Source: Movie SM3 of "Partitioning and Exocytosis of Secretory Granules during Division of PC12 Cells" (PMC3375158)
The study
The authors follow secretory granules, the hormone-storing organelles of neuroendocrine cells, through the division of cultured rat PC12 cells, using electron microscopy, immunofluorescence and live imaging, and also test stimulated secretion in dividing cells.

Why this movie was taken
It is the live recording of granules in a cell going through cytokinesis. The cell expresses hCgB-DsRedExpress, a fluorescent fusion protein that labels secretory granules, shown in grayscale (bright = granule marker). Microtubules and DNA are not shown. Live imaging of this marker was by wide-field fluorescence with a 100x objective, so out-of-focus light is expected. Single panel; a thin line is drawn around the cell in the first frame, which the paper does not explain. The printed clock (h:min:s.ms) runs from 0 to 5 min 30 s over 34 frames, about 10 s apart if evenly spaced. No scale bar.

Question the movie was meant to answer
Where are the secretory granules in a cell undergoing cytokinesis, and do they move, and if so, in which directions?

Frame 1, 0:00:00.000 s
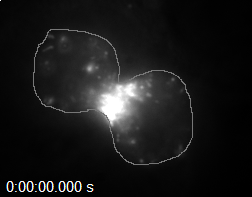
This PC12 cell is in cytokinesis: a furrow has pinched it into two rounded daughter lobes that still share a neck, and most of its labelled secretory granules are crowded there. Chromogranin B is a core protein of these granules, so the hCgB-DsRedExpress fusion travels inside them. In interphase neuroendocrine cells, granules bud from the trans-Golgi network, move along microtubules largely by kinesin, and are held in the actin-rich cortex until calcium triggers exocytosis. Division rebuilds those tracks. By cytokinesis, microtubules of the central spindle typically overlap with their plus ends at the midzone, so plus-end-directed motors could carry granules toward the division plane. The recording asks whether granules gathered there are parked or still travelling, and which way.

The marker forms a saturated mass against one side of the furrow, with a smaller cluster beside it reaching into one daughter. Only scattered puncta occupy the two cell bodies, some close to the outlined edge, so both daughters already hold some granules. Central-spindle transport probably explains the crowding, but microtubules are unlabelled, and marker in reforming Golgi near the neck could contribute. Saturation and out-of-focus light hide individual granules within the mass, and one frame cannot show movement.

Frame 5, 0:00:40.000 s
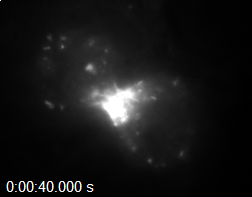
The granule pool at the neck stays in place as a whole, but its margins are in motion, which suggests that granules still engage tracks there rather than sitting as an inert deposit. Over 40 s the main mass and its neighbouring cluster become harder to separate. A narrow, marker-filled strand reaches from the cluster into one daughter, lengthening until about 30 s and then drawing partly back, and by 40 s finer spikes point into both daughters. The strand outlasts several exposures, so it is probably a file of granules on a microtubule bundle, or a Golgi-derived tubule, rather than one granule's blur. Extension and retreat suggest transport both ways, but without microtubule polarity they cannot be assigned to dynein or kinesin.

Granules far from the neck mostly shift only locally, consistent with hindered movement in the cortex. Defocused rings in one daughter sharpen into spots, so a focus or depth change may exaggerate the new spikes. No net redistribution is evident.

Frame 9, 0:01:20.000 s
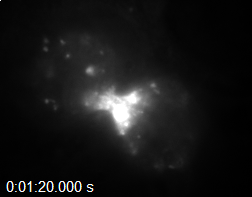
The granule pool is now being reshaped around the neck, so it is not a fixed deposit. Between 40 and 80 s the saturated core loses about a third of its area and shifts toward one daughter, where marker beside the neck increases. In the other daughter a looser, grainy arm becomes distinct, yet the marker there does not increase, so the arm is probably being uncovered as the core withdraws rather than filled with new granules. The side cluster, previously merging with the core, stands apart again. The marker's outline draws inward on both sides of the neck. Continued furrow constriction could be displacing the core to one side, with motors moving some granules along microtubules. The membrane is not visible here, so ingression remains a guess.

Beyond the side cluster, a few granules change position and appear as short streaks, consistent with movement during exposure, but 10 s gaps prevent secure tracking and no consistent direction emerges. Most peripheral granules stay near the periphery. Some there blur, so defocus may account for part of the core's shrinkage.

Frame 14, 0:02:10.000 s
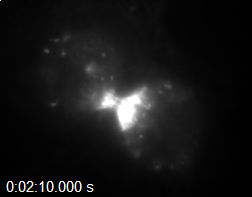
The granule pool is resolving into two unequal pools, one on each side of the division plane, so each daughter seems to be keeping a share next to the neck. Over 50 s the pools' centres move apart by about a third, and the marker-filled neck between them narrows and dims. In one daughter the loose, grainy arm draws together into a compact cluster. In the other, the saturated core enlarges and merges with the side cluster while that pool's overall area shrinks slightly, so granules are packing closer, and bleaching cannot be the main cause of the core's earlier shrinkage. A tightening furrow around the midzone probably splits the pool. In a tubulin-labelled companion recording the spindle poles stay well away from granules split in this way, so transport to the poles would not explain their gathering here.

Single granules move both ways. One bright punctum leaves the core's margin into the larger pool's daughter between 1:30 and 1:40, then is lost. Beside the side cluster, a spot that had stayed in place for about a minute probably sets off along the cell edge, away from the neck, by 2:10. In the opposite daughter, another approaches the neck and stalls by 1:50. Peripheral granules there appear as short streaks yet remain near the cortex.

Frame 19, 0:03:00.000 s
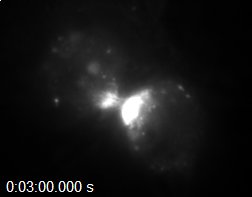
The two pools now come apart, and granules are loosening from the larger one on the side facing its daughter's cytoplasm. A thin marker-filled strand still spans the gap at 2:40-2:50, but by 3:00 no strand is resolved there and what remains is no brighter than the overlapping glow of the two pools. Whether any marker still crosses the neck is therefore open. The saturated core contracts into a crescent: its furrow-facing edge is smooth, as if packed against a boundary, probably furrow membrane, while its opposite edge breaks into bright puncta and short strands. These become distinct by 2:30 and stay close by, suggesting release or short-range transport, though less glare could also unmask granules already there.

The smaller pool frays into fine strands on the side facing its daughter, as if granules were spreading along microtubules that splay out from the neck.

In the larger pool's daughter, the granule moving along the cell edge probably continues away from the neck until 2:30, then largely stalls, as if captured in the cortex. In the other daughter, a peripheral streak becomes a nearly stationary spot, while several others fade, probably through defocus.

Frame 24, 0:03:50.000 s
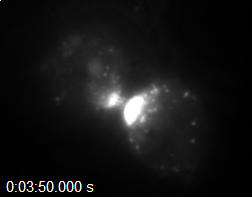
The larger pool is shedding granules into its daughter, giving the best evidence so far for outward transport along tracks. From its shoulder beside the cell edge, granules line up by 3:40 in a narrow file pointing away from the neck, which breaks into separate puncta by 3:50. Such alignment suggests a shared microtubule bundle, though motor and polarity remain unknown. Other puncta spread into the cytoplasm facing the core, while a tail at its opposite end lengthens until about 3:20 and then recedes, so outward movement is not uniform. The core remains saturated, so most of this pool stays by the division plane.

The smaller pool fans into strands until about 3:20, then gathers into a compact centre by 3:50. As it gathers, faint strands and puncta appear beyond it at 3:40, pointing into its own daughter, and form a loose group there by 3:50. This pool may therefore be releasing granules too, though refocusing could reveal ones already present. The gap between the pools holds no resolved strand.

At the larger pool's daughter's far edge, one granule appears by 3:20 and hardly moves afterward, consistent with cortical capture; another appears farther along by 3:50, by transport or refocusing.

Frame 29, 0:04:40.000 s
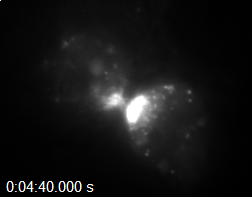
Granules keep spilling from the larger pool into its daughter, but they do so in runs, stalls and reversals rather than as a steady stream. Beside the cell edge, the cluster at the pool's shoulder moves away from the neck until about 4:10, lies closer again by 4:30, then appears farther out at 4:40. If it is the same group, opposing motors could explain this: purified vesicles carrying both dynein and kinesin run, pause and reverse without further regulators [PMC10662051]. Along the opposite edge, a few granules probably travel outward until about 4:20, then largely stall.

The saturated core narrows as its cytoplasmic side breaks into puncta and, by 4:40, short strands pointing inward. These fit a microtubule array fanning from the division plane, though less glare could also unmask them. The smaller pool loosens slightly and its loose group of puncta stays beyond it; the gap between the pools still cannot be told from glow.

At the far edge, a bright spot and its dimmer neighbour shift by short distances and end well separated, suggesting loose cortical confinement rather than firm capture. The granule farther along, steady until 4:20, blurs and fades by 4:40, probably through defocus.

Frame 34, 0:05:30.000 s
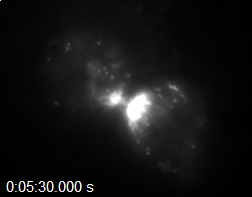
Granules continue to move out into the larger pool's daughter, while most of the marker stays beside the division plane. Several puncta and short streaks lie well clear of the core by 5:00-5:30, and the cytoplasm just in front of it has fewer distinct granules, so they are spread farther out without clearly becoming more numerous. The edge cluster tightens into a short rod parallel to the cell margin by 5:20, with puncta farther along, as if granules share a microtubule or actin-rich cortical track. The core widens again, so the earlier narrowing was not steady depletion. Near the far edge, the pair distinct until 4:50 reads as one spot by 5:00; a spot remains near that edge afterward, so escape from the cortex is not shown.

The smaller pool again condenses into a bright centre with radiating strands, which could be granules along microtubules fanning from the midzone or Golgi membranes. Roughly ten puncta now lie between it and its cell body, against five or six before 3:30, so this daughter too gains dispersed granules, by release or refocusing. No strand is resolved between the pools, and glow hides whether the neck still connects them.

Overall, granules cluster on both sides of the division plane, and a mobile minority moves outward, back and along the margins.

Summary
Chromogranin B-filled secretory granules appear to be shared out in this dividing PC12 cell as a crowded pool that splits at the division plane, with a small mobile fraction supplying the cell bodies. At 0:00 most marker fills the neck as one saturated mass, while scattered granules already occupy both daughters. By 1:20 the mass is three-armed, and by 2:10 it is resolving into two unequal pools as the marker-filled neck narrows. A thin strand still joins them at 2:50; from 3:00 to 5:30 none is resolved, and glow hides whether the neck stays open. A tightening furrow probably divides the pool, although membrane is not labelled.

In a companion recording with labelled tubulin, granules likewise gather at the midzone and then part into two bands while the spindle poles stay well away. In other cells, kinesin-1 carries endosomal vesicles along microtubules to the cytokinetic bridge [PMC10390626], so a similar motor could deliver granules; this movie does not test it. Here, granules leave the larger pool in files and short runs, clearest around 3:40-3:50, with stalls and apparent reversals until 4:40. By 5:30 some lie farther out along that daughter's margin and more puncta lie beyond the smaller pool, yet most marker remains beside the division plane.

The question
The movie answers partly. Location is clear: most granules cluster at the division plane, first as one mass (0:00), then as a pool on each side (3:00-5:30), with a minority in the cell bodies and near the cortex. Granules do move. Outward movement from the larger pool is best supported along the cell edge at 2:10-2:30, at 3:40-3:50 and at 5:00-5:30; the smaller pool may release some from 3:40. Movement toward the neck is seen in one granule that stalls by 1:50, and an edge cluster appears to reverse between 4:10 and 4:40. Others travel along the margin or jitter locally. The balance of directions remains unclear because saturation hides the pools' interior, 10 s gaps limit tracking, and focus changes.

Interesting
First, the daughters hold unequal pools from 2:10 onward: the bright area is three to four times larger in one. A companion cell splits into two bands of nearly equal brightness, so asymmetry is not a rule. The daughters could inherit different secretory capacity, but saturation and depth make me only moderately confident. Volumetric imaging at lower exposure through abscission, in many cells, would test this.

Second, the larger pool has a smooth furrow-facing edge and a frayed cytoplasmic edge (3:00-3:50). Furrow membrane or actin may confine granules on one side while microtubules release them on the other. The shape is clear, though saturation may smooth it; the cause is a guess. Membrane, actin and tubulin labels, plus brief low-dose nocodazole, could separate these roles.

Third, the smaller pool repeatedly forms a bright centre with radiating strands (3:50, 5:30). This may be granules on microtubules fanning from the midzone or marker in reforming Golgi; a spindle-pole aster is less likely, given where the poles lie in the companion cell. My confidence in the pattern is moderate, and in its identity low. Co-imaging a Golgi marker, a centrosome marker and EB1 would distinguish these options and reveal microtubule polarity.

